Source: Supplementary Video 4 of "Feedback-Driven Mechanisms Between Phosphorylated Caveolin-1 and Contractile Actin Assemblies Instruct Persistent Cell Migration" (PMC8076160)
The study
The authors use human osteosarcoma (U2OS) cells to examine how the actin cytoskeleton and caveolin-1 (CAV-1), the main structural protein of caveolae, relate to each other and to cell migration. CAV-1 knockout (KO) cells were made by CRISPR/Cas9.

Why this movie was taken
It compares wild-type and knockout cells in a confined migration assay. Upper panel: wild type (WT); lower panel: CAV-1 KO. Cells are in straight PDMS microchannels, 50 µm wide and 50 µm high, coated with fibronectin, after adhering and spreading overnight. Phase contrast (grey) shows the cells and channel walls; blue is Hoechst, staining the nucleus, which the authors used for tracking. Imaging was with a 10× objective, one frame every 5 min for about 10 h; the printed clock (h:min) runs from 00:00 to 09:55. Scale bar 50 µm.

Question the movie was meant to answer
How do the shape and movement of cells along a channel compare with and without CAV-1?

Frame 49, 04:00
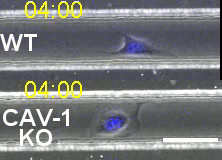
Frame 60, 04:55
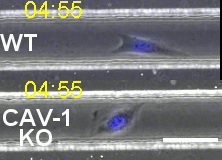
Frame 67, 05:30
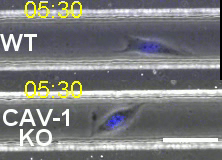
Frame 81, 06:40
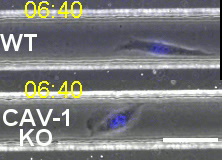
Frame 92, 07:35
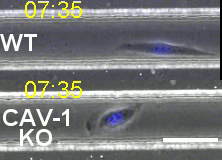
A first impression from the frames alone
The KO ruffle travels sideways around the cell edge, so the protrusion axis turns across the channel. The notes call the ruffle persistent but hardly advancing, which is true only along the channel. Across the channel it moves steadily. At 04:15–05:20 the patch lies on the same side of the channel as the taper. By about 06:10 it has moved roughly 10 µm toward the opposite wall, and by 07:55 it lies well over on that side. By eye, this lateral speed is about 10 µm per hour, close to the WT cell's overall migration speed. Meanwhile the nucleus drifts several µm the other way, toward the taper's wall. The cell's two attachments thus end up on opposite sides and the body lies diagonally. Inference: this cell may have an active protrusion machine that runs along its own margin, or a body that pivots about the taper, rather than no motor at all. If so, the defect is in steering or aligning polarity with the channel, not in generating movement.

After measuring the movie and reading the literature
A ruffling zone slides across the channel
In the one caveolin-1 knockout cell filmed here, the spot where the cell edge ruffles shifted about 14 µm across the channel in under three hours and then stalled near the wall, but the cell already lay diagonally and the one wild-type cell moved sideways at least as fast.

One knockout and one wild-type cell are shown, so nothing here can be assigned to caveolin-1 loss, and the one available control speaks against a knockout-specific effect.

In the knockout cell, from about 04:35 to 07:15, a dark ruffle-like zone on the left margin moves across the channel, away from the wall to which the other end tapers. Tracking gives 13.9 µm at 5.9 µm/h, with drift of at most 0.1 pixel across the channel and contrast several times that of an empty strip. The movement is real but about 60% of the stated speed, comes mostly between 05:45 and 06:45, and stalls near the lower wall.

The claim that the protrusion axis turns is weaker. The nucleus was tilted 25° in the first hour and a half and 21° just before the travel, and stayed at 23-25° during it. The moving ruffle did not produce the diagonal body. Only the line from patch to taper turns, by about 12°.

It is probably not one ruffle. In the paper's 2-s movie of another knockout cell, 31 dark edge events lasted a median of 58 s without consistent sideways shift; recurrence at fixed sites there was modest. Frames here are five minutes apart, and the patch sometimes splits in two. I infer that a favoured ruffling site moves, perhaps with a kink in the margin, seen by eye only. A circulating wave is less likely: a patch on the right margin drifted, weakly, toward the same wall, the opposite sense round the cell. A rigid pivot does not fit the constant nuclear tilt.

The context matters. The lamella was first on the right; it drew in to the taper while the left margin became active. The cell switched ends, and the sideways shift followed.

The wild-type nucleus moved 8.0 µm across the channel in about an hour at 9.7 µm/h, with tilt reaching 36°, before realigning. This partly meets the first reader's own refutation test. Whether knockout cells fail to realign needs many cells.

The broader idea, protrusion intact but direction lost, is close to the paper's own conclusion and was reported earlier for caveolin-depleted fibroblasts, where Rac1 is active round the periphery and cells shunt back and forth. Lateral protrusion travel is also known. What is left as new is a measurement in one cell: a modest example of known behaviour.

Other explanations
1. One protrusion wave running round the margin (about 12%). For: mostly one-way drift; precedents in print. Against: stalls after frame 82 and does not round the end. On the right margin an earlier patch went from y about 128 to 133 (frames 24-42), toward the same lower wall, which is the opposite sense round the cell; but this is weak (2.3 µm/h, rho 0.51; no trend in frames 18-34, 0.4 µm/h).
2. Unrelated spots appearing in order (about 14%). For: double peaks and jump in frames 61-70. Against: 70-88 is close to continuous. The boundary with the best explanation is not sharp at this frame rate.
3. Pivot of the whole cell about the taper (about 10%). For: nucleus rises as patch falls; margin tilts; patch-taper line turns 12°. Against: nuclear tilt unchanged (21→25→23→25°); patch moves 6.8 µm/h relative to the nucleus.
4. Artefact, focus or drift (under 2%). Against: drift at most 0.1 px, empty-strip control.
WT control, 1 of 1 cell: between frames 19 and 31 its nucleus moved 8.0 µm sideways at 9.7 µm/h, tilt up to 36° (mean 25°, frames 17-30); the largest 1-h KO sideways nuclear speed was 3.8 µm/h. By eye its main protrusion shifted toward the lower wall. The WT cell in Supplementary Video 3 also gives small best shifts of 4° at 180 s and 8° at 300 s (correlation 0.29, 0.15), which may be cell movement. So sideways change and oblique axes are not KO-specific; the WT channel cell later realigned to about 0°.

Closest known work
PMC4505459 (opened), the nearest: Cav1-depleted fibroblasts activate Rac1 around the whole periphery, lack a dominant protrusion, and shunt back and forth along matrix fibres with lower persistence but no reproducible change in speed. Same steering-not-motor reading; differs in cell type and matrix, and no lateral ruffle tracking in the passages read.
PMC8076160 (source, opened): broad non-productive ruffling and lost persistence in the same cells.
PMC3914813 (opened): modelling paper that reviews lateral protrusion waves round cells, and a lamellipodium travelling round a PAK3-depleted Drosophila cell; same kind of behaviour, different cause.
PMC3237434 (opened): lamellipodia favour corners of shaped cells, and paxillin loss spreads them round the periphery; corners there are fixed.
PMC3305346, PMC7380942, PMC4262208 (openings only): curvature waves in Dictyostelium, Rho GTPase waves, channel-induced polarity in amoeboid cells.
Left as new: only the measured cross-channel shift of a ruffling zone in one CAV-1 KO cell.

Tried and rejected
First automatic outline of the Supplementary Video 3 KO cell failed (mask filled the panel); replaced by an elliptical band around the edge, which also crosses some cell body, so its lifetimes and recurrence are approximate. Right-margin path tracker in a check locked on the wall early (y=136); replaced in a check, where the drift is weak. WT outline segmentation was unreliable (temporal-median ghosts) and not used; WT shape is read by eye from a check. Plain minimum in a check was pulled to the wall shadow in some frames. Not done: curvature tracking of the margin to test the kink link. Not possible: multi-cell statistics, rescue, actin or Rac1 reporter.

